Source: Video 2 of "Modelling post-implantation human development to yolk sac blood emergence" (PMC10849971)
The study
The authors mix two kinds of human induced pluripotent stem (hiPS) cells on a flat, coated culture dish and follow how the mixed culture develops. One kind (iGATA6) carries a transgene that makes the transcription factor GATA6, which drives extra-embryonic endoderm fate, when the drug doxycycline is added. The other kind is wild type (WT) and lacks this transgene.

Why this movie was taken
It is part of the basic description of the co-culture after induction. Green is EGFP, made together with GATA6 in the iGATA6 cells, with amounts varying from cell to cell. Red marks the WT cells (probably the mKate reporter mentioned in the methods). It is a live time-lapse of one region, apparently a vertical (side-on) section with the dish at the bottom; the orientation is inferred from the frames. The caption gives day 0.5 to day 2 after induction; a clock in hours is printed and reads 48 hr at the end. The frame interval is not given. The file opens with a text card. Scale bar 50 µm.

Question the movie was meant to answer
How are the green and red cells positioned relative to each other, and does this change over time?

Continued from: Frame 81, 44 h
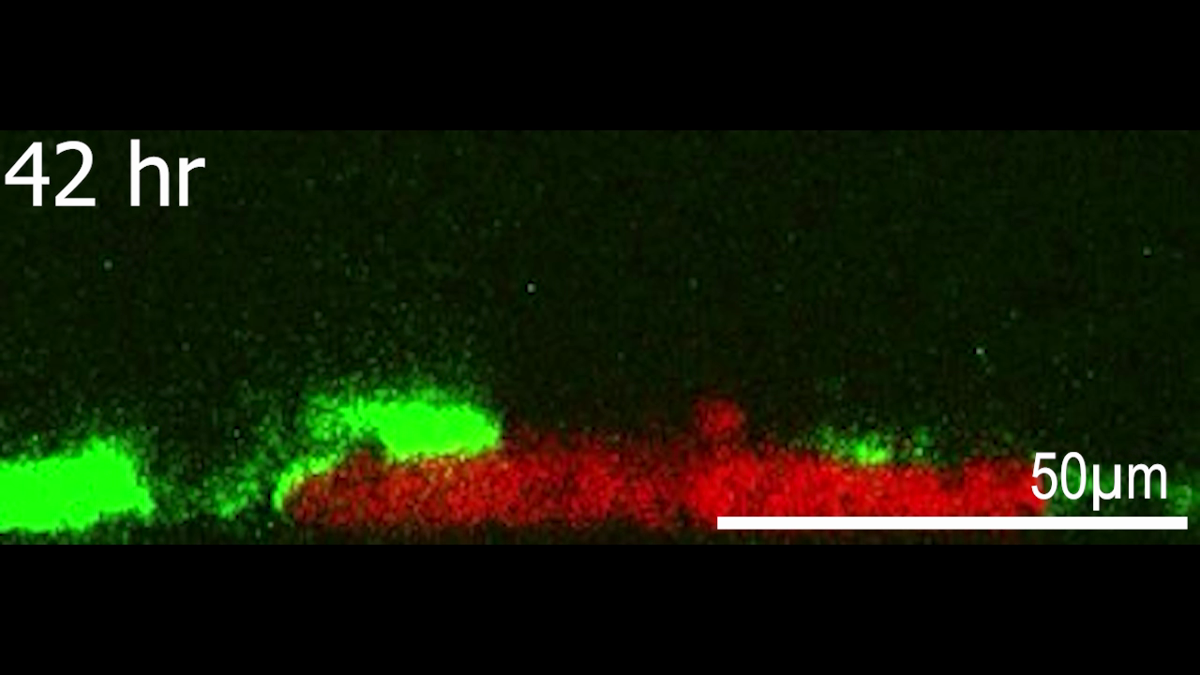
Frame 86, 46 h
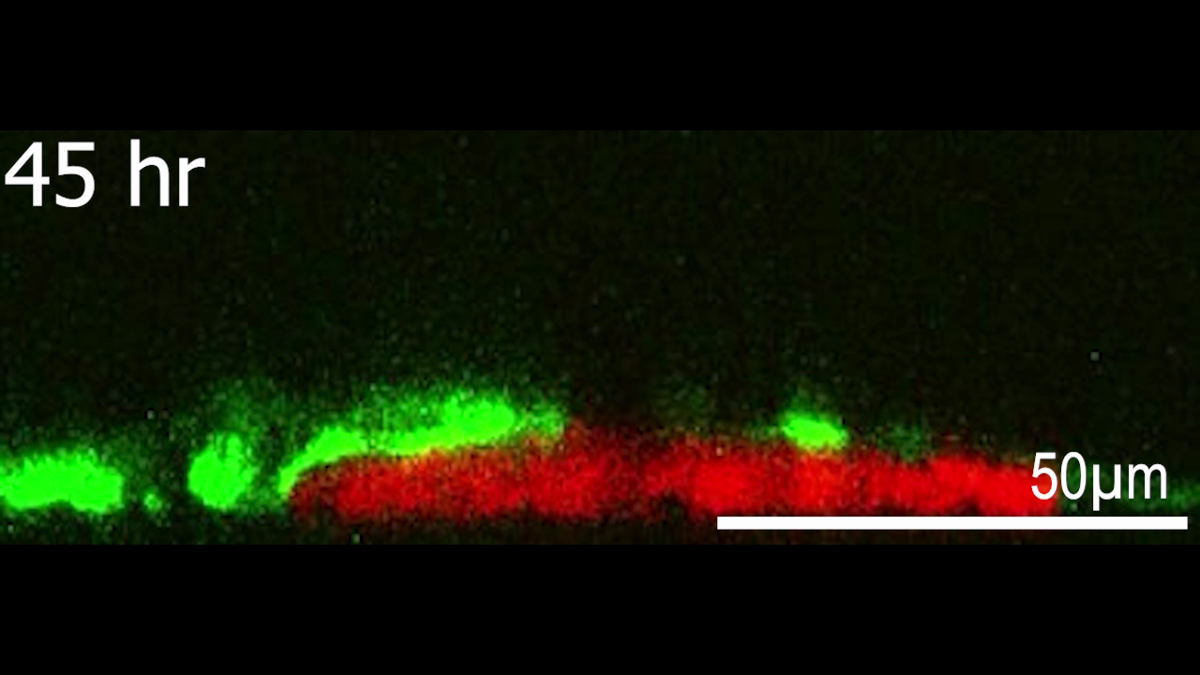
Between 42 and 45 h on the printed clock, the iGATA6 cover becomes one continuous, thinner sheet about 30 µm long, running from the disc's foot over its shoulder and onto its top. The strip climbing from the foot now joins the cover, which fits cells spreading and linking up, perhaps by cadherin contacts. The cover's dim leading margin reaches about 7 µm farther inward, although its strongly EGFP-positive part gains only about 3 µm. The disc edge barely shifts, so undercutting does not explain this.

On the far side, the iGATA6 patch is brighter and lies about 6 µm farther inward, if it is the same cell. The gap between the two strong covers narrows from roughly 35 to 23 µm. It is no longer wholly bare: weak EGFP now lies over its far half, thinnest next to the patch and with a faint haze just above the surface. This could be a thin process from the patch or a cell just out of the section. The wild-type body that sat there is gone, favouring loose debris or a shed cell.

A rounded, strongly EGFP-positive cell appears beside the disc as the outer cell thins and withdraws about 3 µm. It could have separated from that cell or entered the section; its rounding alone does not show division.

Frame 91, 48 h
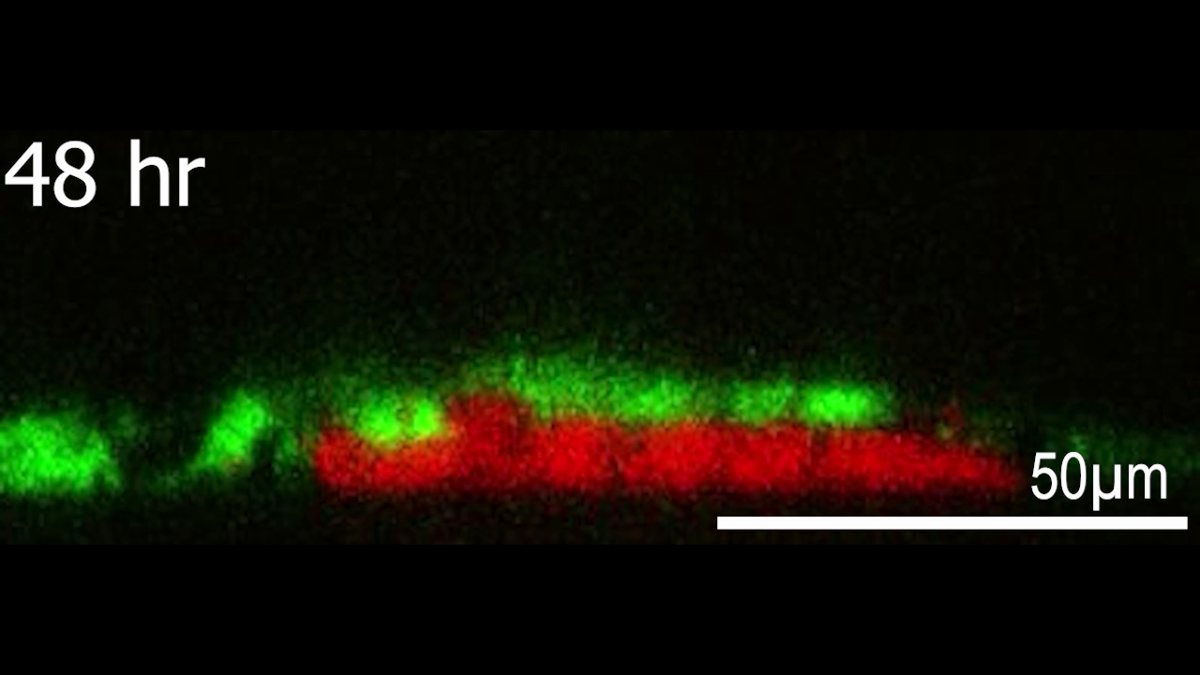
Between 45 and 48 h on the printed clock, iGATA6 cells close over the wild-type disc's centre, making the culture clearly layered. EGFP-positive cells now span about 55–60 µm of the roughly 75 µm disc, and the former 23 µm gap, faintly EGFP-positive over its far half at 45 h, is reduced to a slight break. Cells probably spread inward from both sides, the faint signal being an early sign of this, but cells arriving from outside the section could also have filled the gap. The whole culture sits about 3 µm higher, the disc looks some 6 µm narrower and the grain differs, so a changed plane may exaggerate this step.

The cover is not uniform. A strong iGATA6 patch nests in the disc's shoulder beside a wild-type mound that rises to its level, while the strip to the foot is gone and the far margin stays largely bare. The rounded outer cell now leans toward the disc, perhaps re-spreading.

From side-by-side at 12 h, iGATA6 cells have come to lie over wild-type cells that keep the dish. This hypoblast-like order arose through reversible climbing plus early undercutting; cell fate itself is not shown.

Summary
Doxycycline makes iGATA6 cells produce GATA6 and EGFP, while wild-type cells lack the transgene. GATA6 probably changes adhesion and motility so that the two populations sort, as hypoblast and epiblast do in embryos. A companion wide-field recording shows the cells mixed over the first 12 h. In this section at 12 h, iGATA6 cells already flanked a compact, domed wild-type disc. From 12 to 18 h they overlapped its shoulders, largely because wild-type cells spread beneath them on one side, where iGATA6 contact with the dish fell from about 13 to 6 µm. By 27 h the strong flank had mostly lifted onto the disc, leaving a weak foot, and the opposite cell had climbed without leaving dish level. Cover on that far side was lost by 30 h, when the section or settings probably changed. The main cover advanced about 9 µm by 33 h, fell back by 39 h, and had re-extended by 42 h. It joined a strip from the dish at 45 h, when weak EGFP already lay over part of the remaining gap. By 48 h, EGFP-positive cells spanned about 55–60 µm of the 75 µm disc, with a bare far margin. Most wild-type cells kept the dish throughout.

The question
The iGATA6 and wild-type cells are side by side at 12 h and end layered, with iGATA6 cells above wild-type cells. The movie shows this change clearly for one disc in one section: abutting flanks at 12 h, overlapping shoulders at 18 h, a one-sided cover at 33 h, retreat at 39 h, and a near-continuous cover at 48 h. It only partly shows how this happens. The 30–33 h and 39–42 h advances occurred with little disc-edge movement, which supports active spreading, but undercutting contributed early. The final closure fell between 45 and 48 h, with faint signs at 45 h, and could include cells entering the section. With one image every 3 h and no single-cell tracks, migration, division and arrival from elsewhere cannot be fully separated.

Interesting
First, the iGATA6 cover advances, retreats and re-advances (33, 39 and 42 h). The wild-type surface may grip poorly until matrix or cell contacts stabilise the cover. In mouse embryos, endoderm precursors migrate by protrusions and lay down laminin that may guide later cells (PMC11906357). Confidence is moderate, because the plane may shift. Three-dimensional tracking with laminin or integrin-β1 perturbation would test this.

Second, the wild-type disc flattens gradually, from about 13 µm tall at 12 h to about 8 µm from 42 h on. Its early widening, from about 59 to 64 µm by 18 h, comes with undercutting and may help layering by displacing iGATA6 cells from the dish. Most later widening is a single step of about 14 µm between 27 and 30 h, when the image itself changed, so it cannot be read as steady spreading. Confidence is moderate for flattening and low for this role. Volume measurements and discs confined on micropatterns, with and without iGATA6 neighbours, would test it.

Third, EGFP brightness does not tell which iGATA6 cells end up on top. The strong flank and the dimmer opposite cell both move onto the disc by 27 h, and from 30 to 45 h cells at the display maximum occur both in the cover and beside the disc. Climbing may therefore depend on contact or position more than on transgene dose. Confidence is low, since clipped EGFP hides dose differences. Tracking calibrated clones at varied doxycycline doses would test it.

